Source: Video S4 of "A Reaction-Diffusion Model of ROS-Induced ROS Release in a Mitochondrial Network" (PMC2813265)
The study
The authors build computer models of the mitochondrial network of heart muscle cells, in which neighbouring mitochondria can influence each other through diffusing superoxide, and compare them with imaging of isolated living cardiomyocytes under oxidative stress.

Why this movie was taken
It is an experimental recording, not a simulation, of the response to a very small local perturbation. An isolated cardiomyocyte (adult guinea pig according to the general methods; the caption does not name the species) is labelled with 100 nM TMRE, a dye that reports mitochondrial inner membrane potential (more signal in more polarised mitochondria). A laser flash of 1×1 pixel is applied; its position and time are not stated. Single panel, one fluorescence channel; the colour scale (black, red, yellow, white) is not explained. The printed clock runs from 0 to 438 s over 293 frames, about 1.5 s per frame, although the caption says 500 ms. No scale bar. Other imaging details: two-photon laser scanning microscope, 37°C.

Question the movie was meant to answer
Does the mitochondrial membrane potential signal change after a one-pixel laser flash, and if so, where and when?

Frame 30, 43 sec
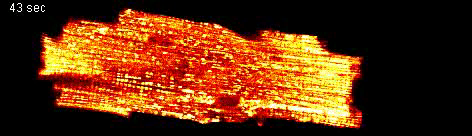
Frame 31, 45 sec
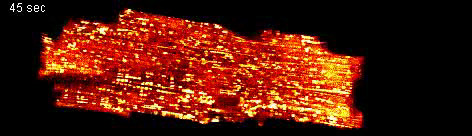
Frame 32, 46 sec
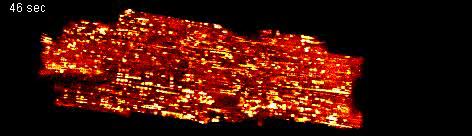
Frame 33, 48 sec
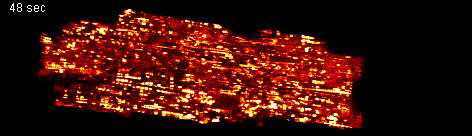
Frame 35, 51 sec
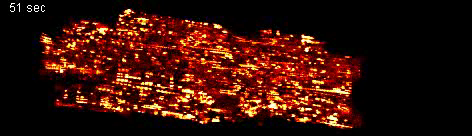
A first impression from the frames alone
A tiny patch fails slowly for about 11 s, then about half the cell's length loses potential within one frame. Seen (earlier notes): TMRE falls by roughly a quarter to a third in a patch about 8% of cell length while the rest stays polarised; between 42 and 43 s the loss appears across about half the cell. Known: superoxide-induced superoxide release can make depolarisation regenerative. Inference: either a slow local fire must reach a critical size before launching a wave, or the flash acts on a network that is already near threshold everywhere, so that a near-synchronous transition replaces a true wave. One frame every 1.5 s cannot separate these. A one-pixel trigger recruiting most of the cell is the strongest result here.

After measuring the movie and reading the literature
A growing weak spot precedes the cell's collapse
In the one heart cell filmed, a spot of mitochondria at a pinpoint laser flash slowly lost signal and widened to about 9 micrometres over seven frames, and only then did most of the cell lose its charge, from the middle outward.

This rests on one cell and one flash. No unflashed cell and no other flash movie is available, so that the flash caused the collapse, and by which molecule, is untested.

What is seen is a two-stage event. The flash mark appears in frame 22. From then a spot at the cell centre dims, to 0.76 of baseline by frame 29, while the cell beyond 60 px stays at 0.99-1.01. A deepening spot can look as if it grows, so its shape was fitted: its width doubles, from 4.8 to 10.6 px, after its depth has largely levelled off. It is the only interior region that stays below 0.90 through frames 25-29. Widening is clear to 12 px, marginal to 18 px, and within controls further out. The total deficit rises by 133 px-equivalents against a maximum of 30 at 193 control sites. One-off bleaching would not do this; delayed photodamage in scattered light might.

Using sarcomeres as a ruler, the spot is about 9 um across, 1.2% of cell area, when the collapse begins. Then the area below 0.85 jumps to 3,727 px in frame 30, against 348 or 569 extrapolated. The first reader's 'half the cell in one frame' is about a third of its length, and mostly shallow. Half-loss times run outward over one and a half frames. That disfavours strict synchrony, but not a gradient of thresholds: the fitted origin lies 20-25 px from the flash site, with an interval that excludes it, and the flash is close to the cell's geometric centre. Apparent speed is about 29 um/s on the clock; the paper cites 22 um/s.

Other results do not help the reading. Dim pixels in the patch did not brighten, so escaping dye was not detected, and the patch's pattern matched the final mosaic no better than controls.

The paper's Figure 10 plots the whole-cell mean and puts the flash arrow at the fall, corresponding to about frame 29 rather than 22. The slow phase is therefore missing from the figure. The three time bases conflict, so it lasted between 4 and 12 s. The authors do describe delays and an 'initial spreading of the oxidative load' in general.

Later work measured 11-23 s delays after much larger flashes (PMC7077512), and a model predicts gradual local loss before waves (PMC7519669). This is a new case of a known kind. New, in what was read, are the measured widening in this cell and the arrow mismatch. Whether a critical size or a timer sets the launch needs graded flashes, faster imaging, a redox sensor and unflashed cells.

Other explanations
(1) Bleaching as the whole patch: about 5%. A single flash with redistribution cannot deepen, widen and increase total deficit for seven frames. An initial bleached part is possible.
(2) Focus or motion artefact: about 3%. Such blobs occur but do not persist; no other interior region stays low in frames 25-29.
(3) Near-synchronous cell-wide transition or phase wave set by a gradient of thresholds: about 20%. Outward ordering spans 1.5 frames, so strict synchrony is disfavoured, but a phase wave is not excluded; the offset origin and central flash site favour keeping it.
(4) Spontaneous or scan-induced collapse that happened to follow the flash: about 5-10%; no unflashed control.
(5) Delayed photodamage in a scattered light cone, no recruitment, with the wave timed separately: about 25%, overlapping the others. It predicts a widening patch too.
Critical size and time-to-threshold cannot be separated with one event.

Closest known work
Nearest experiment: PMC7077512 (opened in passages). Guinea-pig myocytes flashed over 20x20 pixels (8.7 um square, about 30-40 mitochondria): delay 23 s in controls (n=11), 11 s in diabetic cells (n=23), then a wave at about 10 um/s. Same: flash, delay, wave. Differs: larger flash; delay given as one number; no patch growth in passages read.
Nearest mechanism: PMC7519669 (opened in passages). Model with gradual local depolarisation, outward peroxide spread, reserve depletion, then waves; cites experiments with gradual irreversible loss inside the flashed region and delay over a minute. Differs: simulation, longer delay.
PMC2813265: source, opened.
PMC384767 (Aon 2004) could not be opened; Aon 2003 not available. Either may already show local growth.
Left as new: the frame-by-frame widening of the spot after a one-pixel flash in one cell, and the mismatch of the figure's arrow with the movie.

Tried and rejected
Bleaching alone; drift, focus and noise; deepening of a fixed-width spot; strict synchrony. Exact repeated frames: none. Came out against or empty: dye release within the patch not seen; mosaic match not beyond controls; wave origin not at the flash site; outermost ring of widening not beyond controls; origin fit from 80%-loss times explained little variance, 837 of 939 left; Video S3 precursor unresolved.

